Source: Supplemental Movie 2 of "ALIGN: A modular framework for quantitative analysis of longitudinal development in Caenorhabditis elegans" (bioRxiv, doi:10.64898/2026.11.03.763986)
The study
The authors built image-analysis software for long time-lapse recordings of single worms. It segments each animal, computationally straightens it, checks image quality and extracts measurements. The worms move freely in small agarose chambers filled with bacteria as food, so posture and position differ between time points.

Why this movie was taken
It illustrates the straightening step. It is a montage of 25 wild-type C. elegans, stacked one above the other, one animal per row, followed through larval development. All carry eft-3p::mScarlet, a red fluorescent protein made in somatic tissues, shown here in grey. In each image the midline was computed from the animal's segmentation mask and the image was warped along it, so natural bending and location in the chamber are removed. The time resolution is 10 min; no clock is printed, and the exact start and end times are not given. Scale bar 200 µm.

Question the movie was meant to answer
How do the shape, size and appearance of individual worms compare across time and between animals when all are displayed in a common straightened form?

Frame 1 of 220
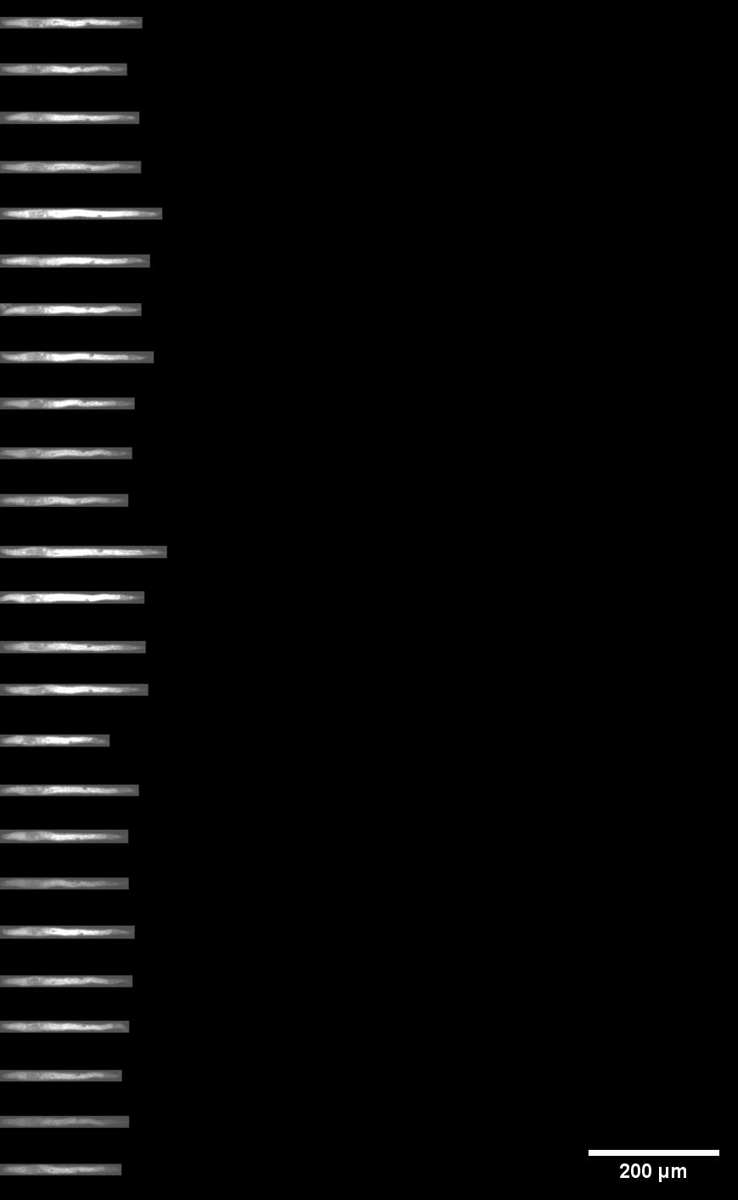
Each row is one young *C. elegans* larva, a tube-within-a-tube animal. A muscular pharynx pumps bacteria into an intestine of only 20 cells, which absorbs and stores the nutrients, and hypodermis and body-wall muscle surround the gut beneath a collagen cuticle. Larvae pass through four stages, L1 to L4, separated by molts. In each molt the animal stops feeding, builds a new cuticle and sheds the old one. Most growth comes from enlargement of existing cells, including intestinal cells that replicate their DNA without dividing, alongside divisions in lineages such as the seam and gonad. The eft-3 promoter normally drives a translation elongation factor, so mScarlet fills somatic tissue broadly. With posture removed, the movie can compare growth and tissue layout between individuals.

The animals now appear to be early L1s: most are about 185 to 230 µm long, close to the length known for hatchlings. The brightest mScarlet forms a band through the mid-body, probably the intestine, behind a dimmer anterior region that is probably the pharynx; the signal tapers toward the tail. The cohort is not uniform: lengths span roughly 165 to 255 µm, and mScarlet brightness also varies. Small differences in hatching time could explain this, as could egg size, reporter level or segmentation error.

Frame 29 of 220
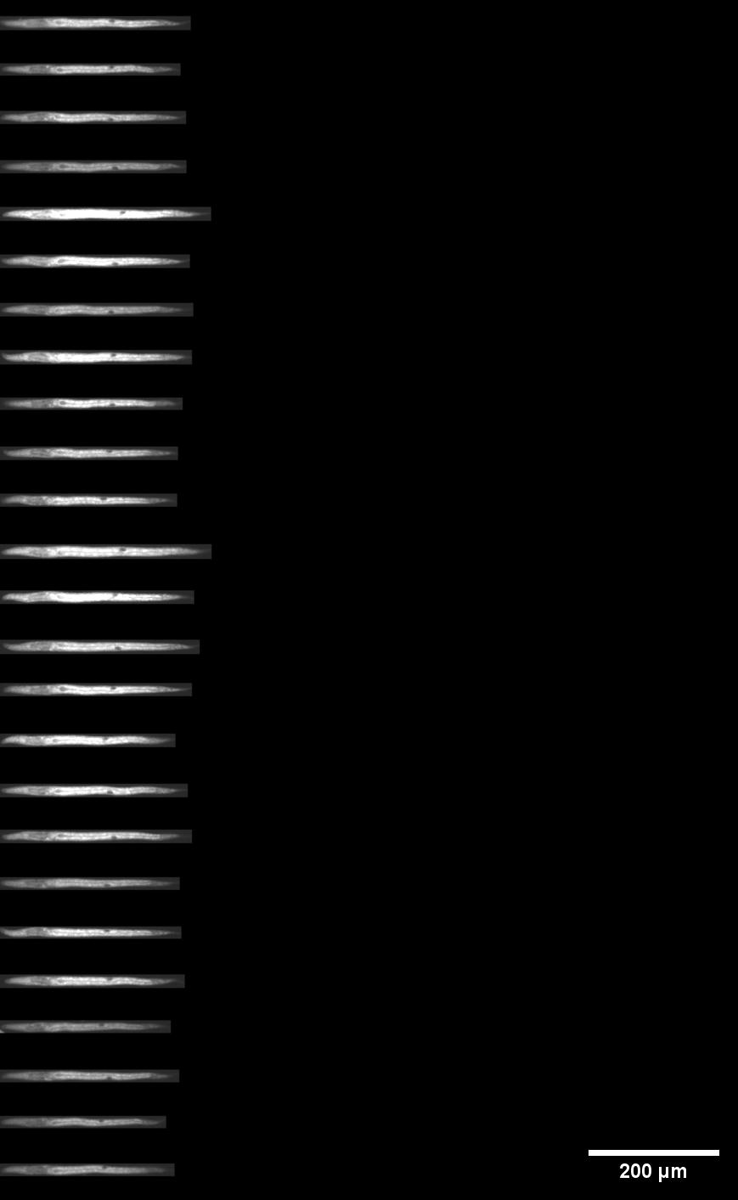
The larvae are growing steadily, probably still within L1: over roughly 4.7 h, if each frame is one 10-min time point, typical length rises from about 205 to 285 µm. No shared growth pause appears, and in many animals a dim patch now lies just behind the pharynx, inside the front of the bright intestine. It is probably swallowed bacteria in the gut lumen, so the cohort seems to be feeding and has not visibly entered a molt. Intestine, muscle and hypodermis must enlarge together, fuelled by absorbed nutrients; the mScarlet-rich trunk lengthens with the body.

A small mScarlet-poor spot is now clear in many animals, just behind mid-body. It is probably the gonad primordium, whose germ cells often silence transgenes; in other work they begin dividing during L1.

The two longest larvae, now about 320 µm, keep their lead, suggesting an early size or age difference is carried forward. The initial 165 µm outlier lengthened step by step to about 220 µm within 50 min, too fast for growth. Its head, gonad spot and tail were all present and simply closer together at first, so it was probably a compressed, newly hatched larva stretching out.

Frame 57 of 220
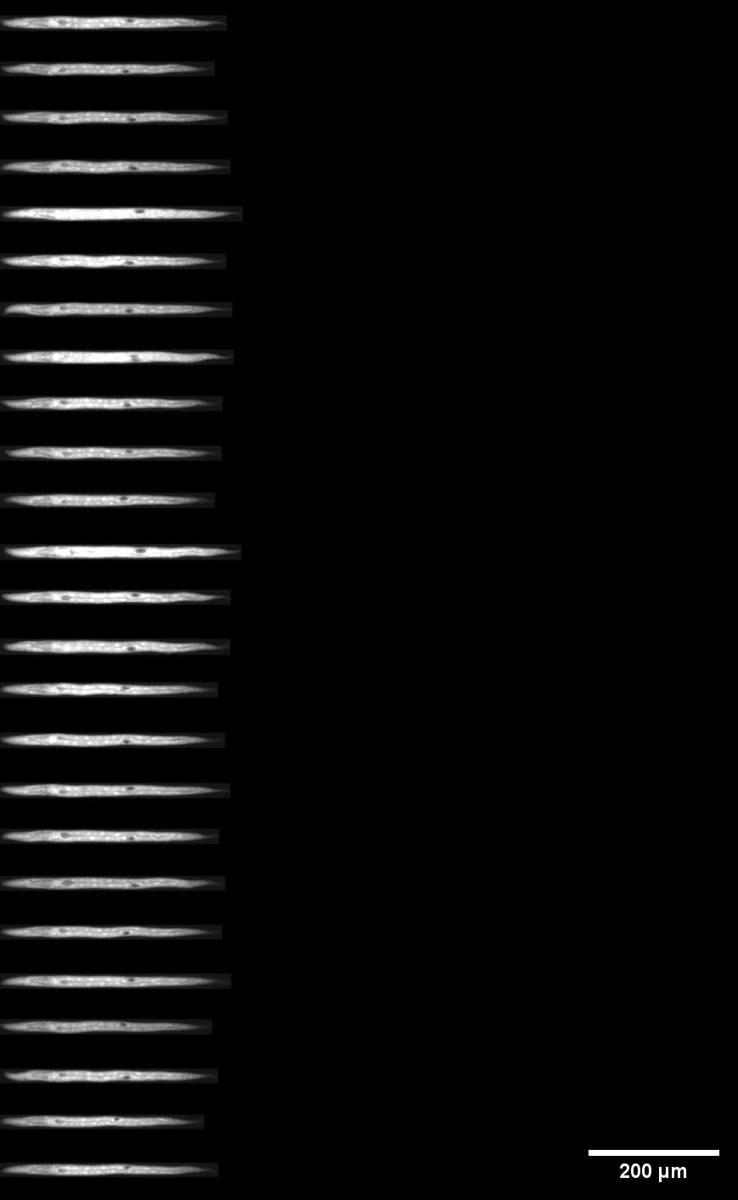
The larvae are still growing, probably in late L1, but now thicken as well as lengthen. Over about 4.7 h typical length rises from about 285 to 345 µm, so elongation has slowed from roughly 17 to 13 µm per hour, while trunk width increases from about 11 to 15 µm. The two longest, now near 370 µm, are losing their lead. One of them barely lengthened for about 2 h while its gut lumen faded, then shortened to about 345 µm ten minutes ago and has just recovered as a thin lumen and an anterior pocket return. It is probably just leaving the L1 molt, during which larvae stop feeding, though no shed cuticle is visible.

The mScarlet now fills head and trunk more evenly, and several initially dim animals have brightened. Somatic cells are probably making the protein faster than growth dilutes it, though thicker bodies also add signal.

The mScarlet-poor spot behind mid-body is larger and clearer in nearly every larva, supporting a gonad primordium whose germ cells are beginning to proliferate; individual divisions are not resolved. The dim patch about a quarter of the way back is still clear in many larvae. It lies behind the pharynx, as expected for food in the anterior gut.

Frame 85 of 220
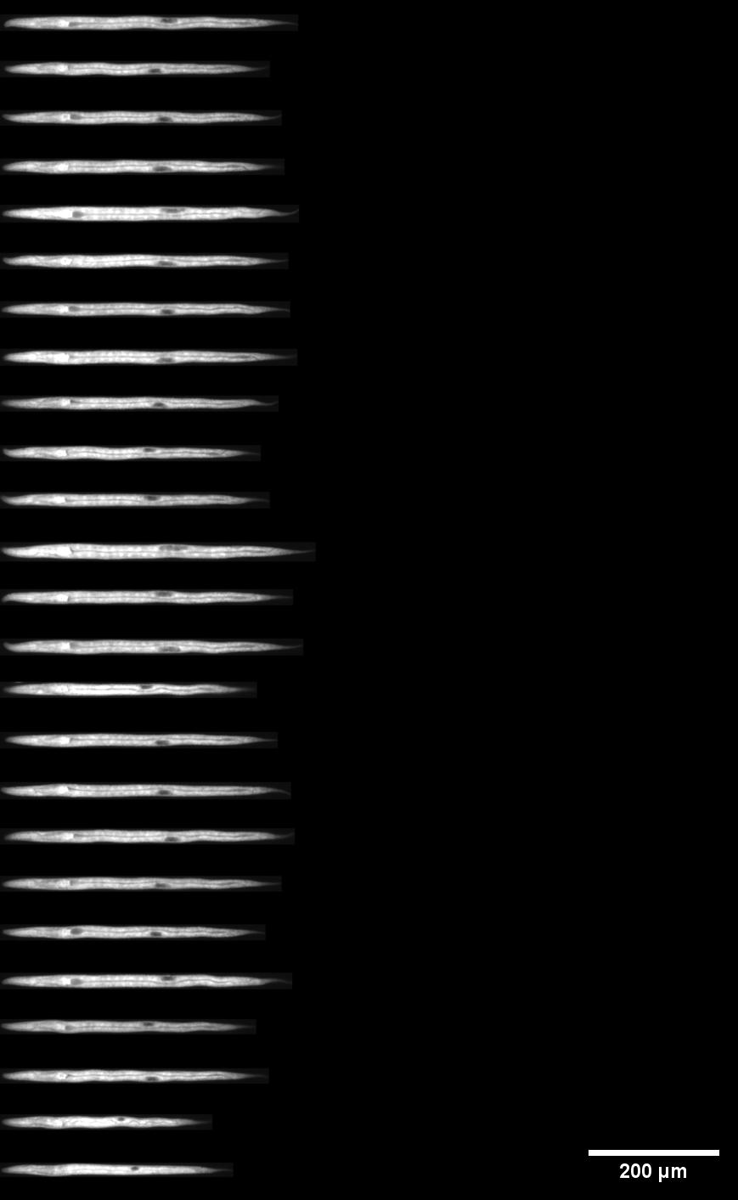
Most larvae have probably passed through the L1 molt and entered L2. Instead of growing steadily, they stalled near 330-370 µm, shortened by a few percent over the last half hour or so, then lengthened abruptly. The longest larva leads, gaining roughly 45 µm in about 50 min, several times its earlier rate. Others follow over about 4 h, commonly gaining about 35 µm within a single 10-min interval, and typical length reaches about 435 µm; the two smallest still appear paused. In other work, lethargic larvae stop feeding with a constricted pharynx and intestine, volume growth halts or turns slightly negative for about 2 h, and a sudden increase follows (PMC9170734). Hatching order or body size probably sets the stagger. Shed cuticles are not visible.

During the pause, mScarlet becomes brighter and more uniform in many larvae and the gut's dark centre fades, as expected if feeding stops, the lumen empties and protein accumulates without dilution by growth. As elongation resumes, a dark midline separates two bright intestinal walls, consistent with a lumen refilled with bacteria. The new cuticle probably permits this rapid stretch.

The dim anterior patch now lies just behind a bright pharyngeal bulb, consistent with food-filled anterior gut. The gonad has elongated in the advanced larvae, consistent with continued proliferation.

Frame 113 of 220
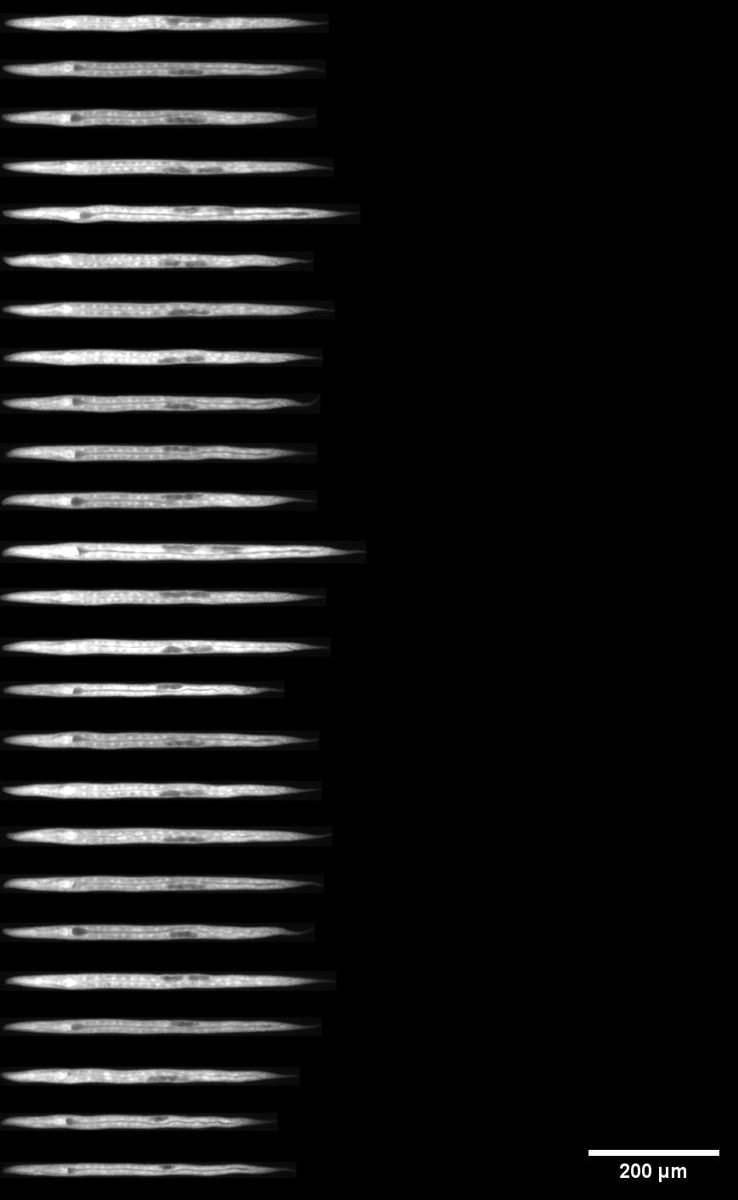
The cohort has grown through L2, and the most advanced larvae have probably completed the L2 molt. The longest animal held near 510 µm for over an hour with bright, nearly uniform mScarlet, shrank to about 455 µm over half an hour as its whole body contracted, then reached about 555 µm within an hour. Its dark gut midline returned within one 10-min interval while it was still only back at its earlier length, so the lumen refilled before the animal passed its old size. A second followed about an hour later with the same sequence. This repeats the earlier pause, shortening, refilled lumen and rapid elongation, supporting molting as its cause. Several others, now near 490-510 µm, have stalled with fading gut lumens and may be entering the same molt.

The two smallest resumed elongation early in the interval, probably leaving the L1 molt. Another small larva has barely grown recently, suggesting slow growth as well as late timing.

The compact gonad has become a long mScarlet-poor region, split into two patches with a brighter gap in the most advanced larvae. In other work, somatic gonadal cells gather centrally around the L2 molt and separate the germ cells into two future arms; that probably explains the gap.

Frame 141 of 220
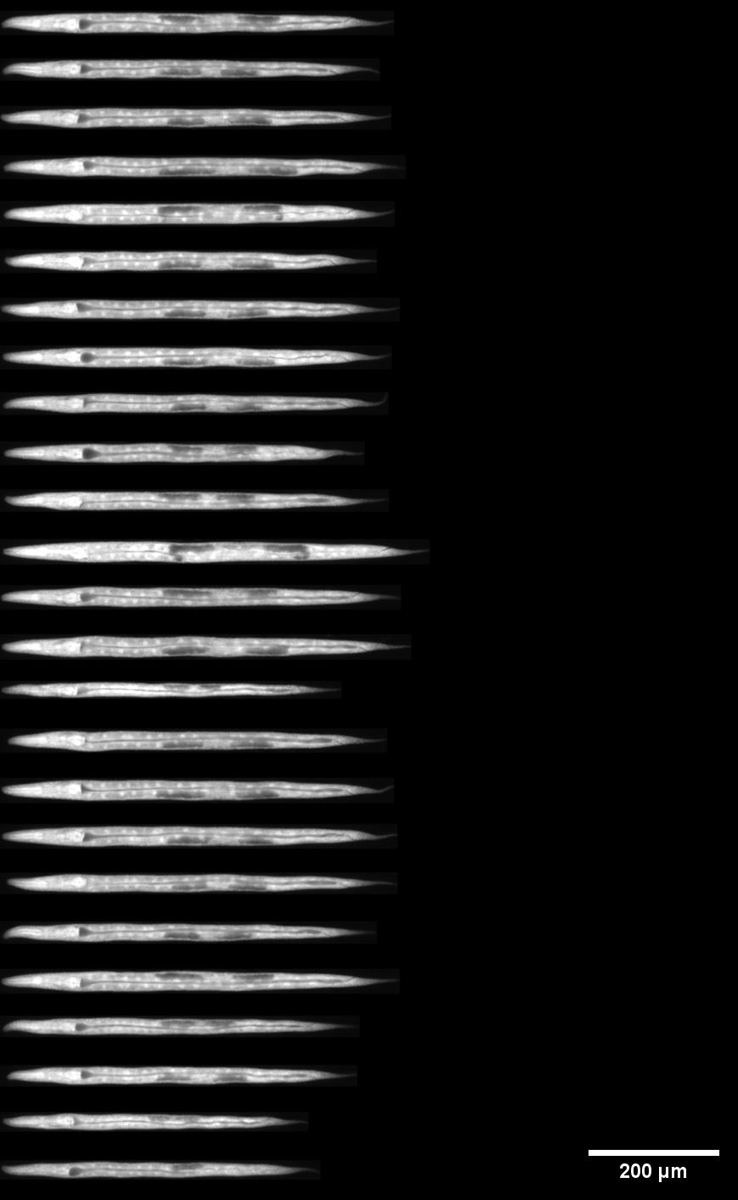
Nearly the whole cohort has now probably left the L2 molt and is growing as L3. Early in the interval many larvae sat near 490-510 µm with uniform mScarlet; they then elongated, one by about 45 µm in 40 min, as the dark gut lumen returned. Others followed over roughly 3 h, and typical length is now about 590 µm. One of the smallest stalled near 460 µm and jumped only in the last 1.5 h, so its whole schedule lags.

The two leaders are slowing, near 600 and 655 µm, and their lumens have faded, suggesting they are entering the L3 molt.

The germ-cell patches have lengthened and moved apart in most animals, probably as distal tip cells lead the gonad arms outward and somatic gonad cells occupy the brighter centre. In the longest larva the outer arm ends now bend toward the opposite body side. In other work, these cells turn from ventral to dorsal in late L3, so this probably marks that turn.

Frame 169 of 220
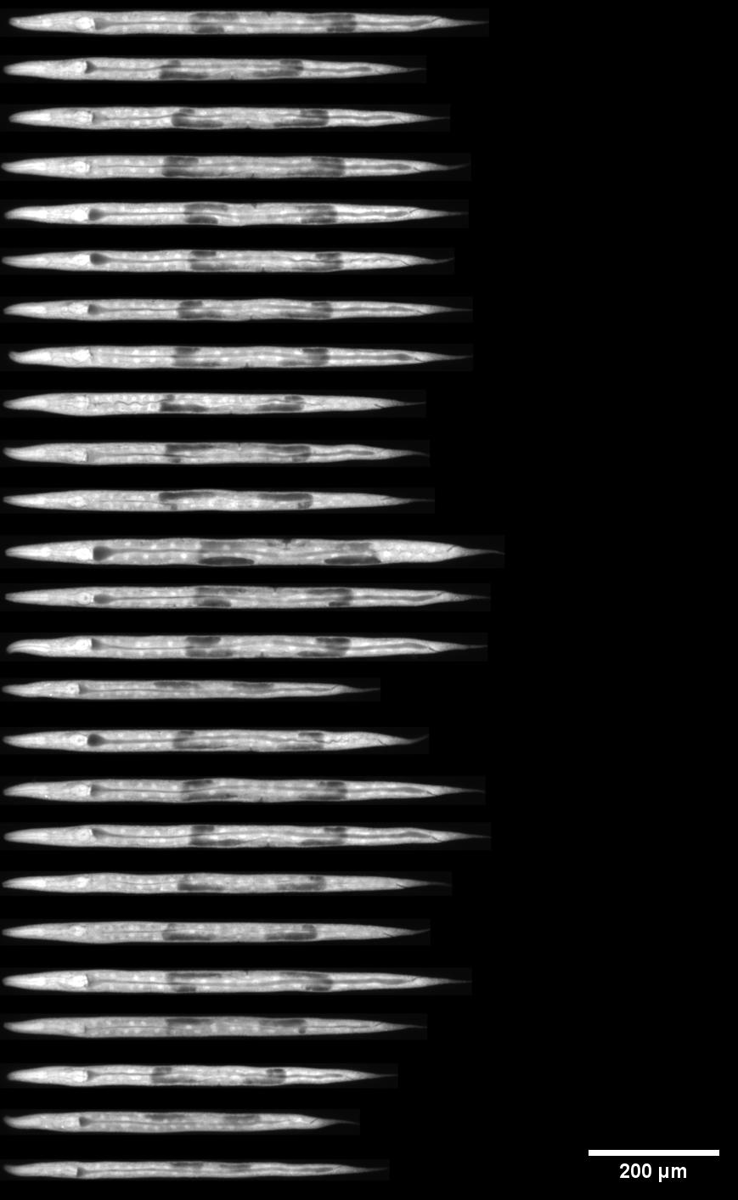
Most of the cohort has probably gone through the L3 molt and is starting L4. The longest larva regained its gut lumen first and grew from about 655 to 765 µm. Many others turned uniformly bright near 630-670 µm with faded lumens, then elongated as the dark midline returned, one by about 45 µm in 40 min. Several still look paused, and the three slowest, at about 545-590 µm, are probably still L3.

Around this pause, the gonad ends bent across the body in most animals, so mScarlet-poor germline now lies on both sides of the gut. This supports the ventral-to-dorsal turn of the distal tip cells and ties it to late L3. In the leader, the germline patches now lie mainly on the side opposite their start and extend back toward mid-body, as expected for reflexing arms.

A small dark notch has appeared at the leader's mid-body, on the gonad's original side, and fainter ones in a few others. It is probably the forming vulva, where epidermal cells invaginate in L4, which would confirm that side as ventral.

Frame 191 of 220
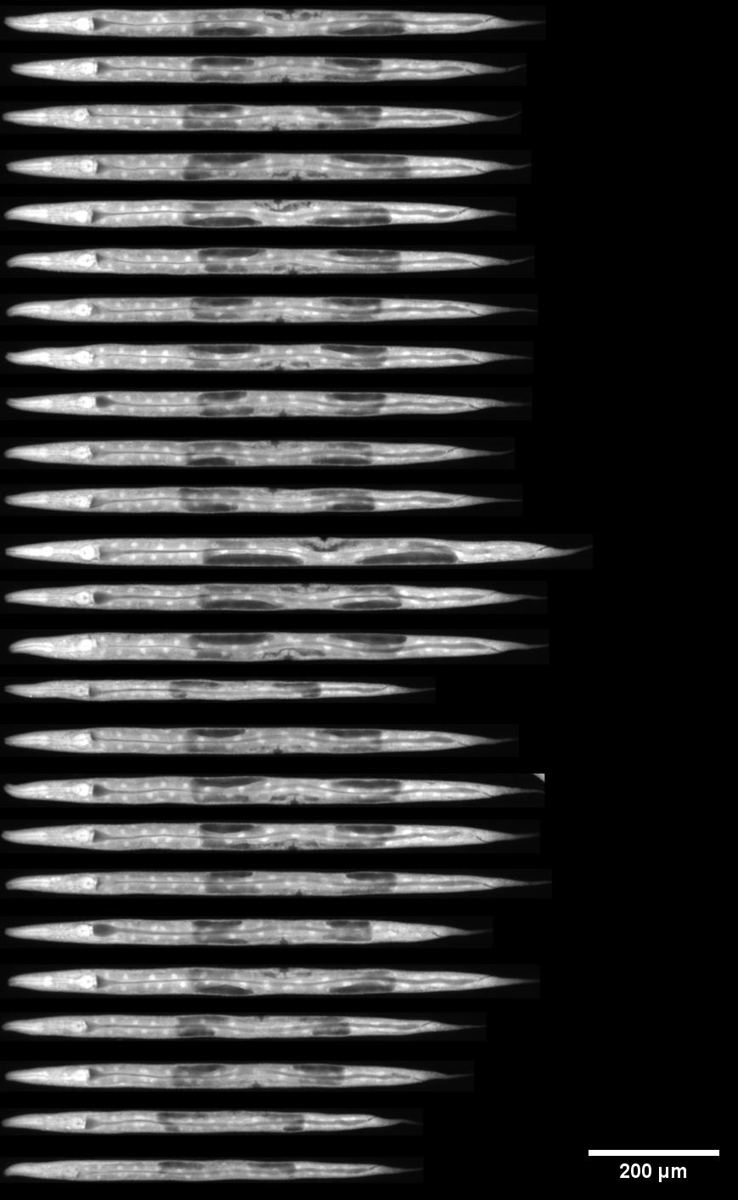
Most of the cohort is now growing through L4 and building its reproductive system. Over about 3.7 h, typical length rises from roughly 690 to 800 µm, and the leader reaches about 895 µm. Among the slowest, one held near 620 µm with a faded gut lumen for over 2 h, then gained about 45 µm within 40 min as the dark midline returned, probably leaving the L3 molt. Another still looks paused near 645 µm.

The mid-body notch has spread to most animals, and in the leader it has widened into an arched cavity. This fits the L4 vulva: its cells invaginate, then form a lumen. Dark gaps beside it in some advanced larvae may be uterine or vulval lumen.

The mScarlet-poor germline now lengthens mainly opposite the notch, supporting dorsal gonad arms that grow back toward mid-body behind their distal tip cells. The gut bends between these enlarging dorsal arms and the ventral vulva and uterus, which are probably displacing it.

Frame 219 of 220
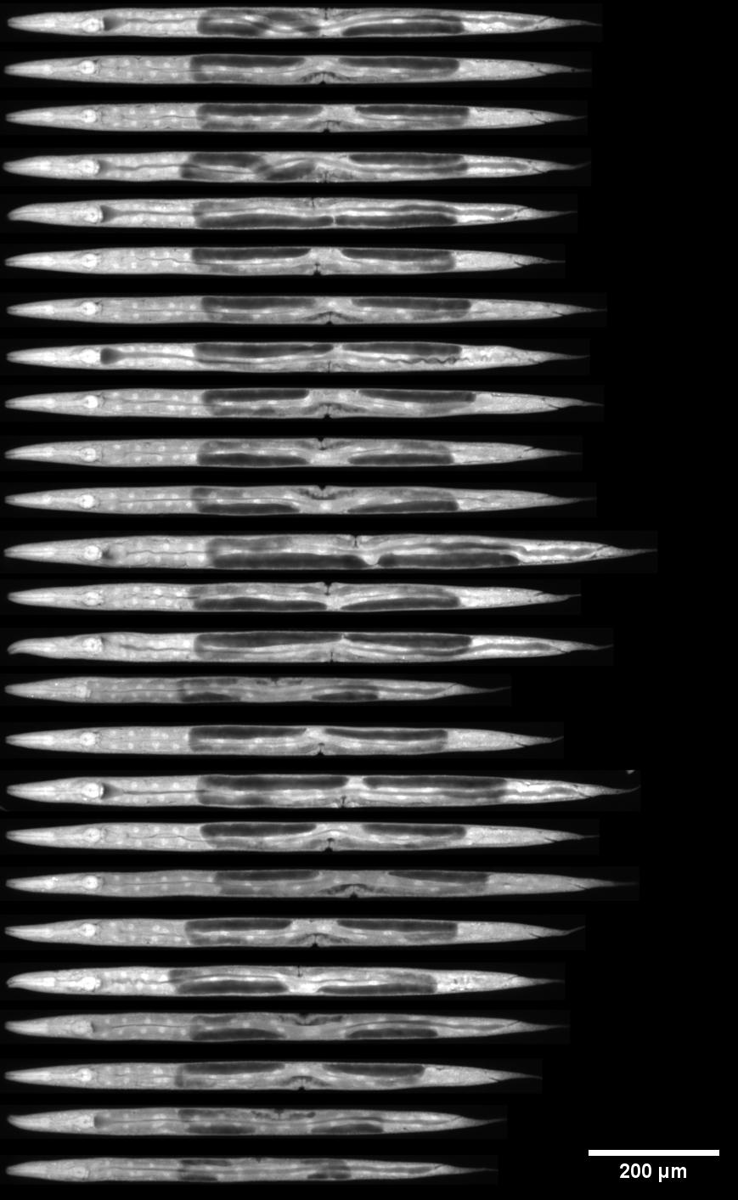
The most advanced worms have probably completed the L4 molt, making the longest a young adult. That leader shortened from about 910 to 860 µm over nearly 2 h, with its gut lumen faded, while its arched vulval cavity narrowed to a slit. A hind-gut lumen then began to reappear, and within the next 10 min the worm gained about 80 µm; it reached about 1 mm in another 1.5 h and has since levelled off. A second animal followed about 1.5 h later, and a few others have recently regained their lumens. The abruptness suggests release from the old cuticle and from body contraction as well as growth.

Much of the cohort is one step behind. The arched vulval cavity first enlarged, then closed to a small dark notch as the gut lumen faded and length stalled near 850-900 µm. In other work, the vulval lumen narrows and collapses at the end of L4 (PMC4464634), so this fits. One worm of about 960 µm still has the arch, so length alone does not set stage. The slowest, near 750-770 µm, are probably earlier in L4.

The mScarlet-poor dorsal gonad arms now almost meet opposite the vulva, consistent with continued germline growth and arm extension. Embryos are not visible.

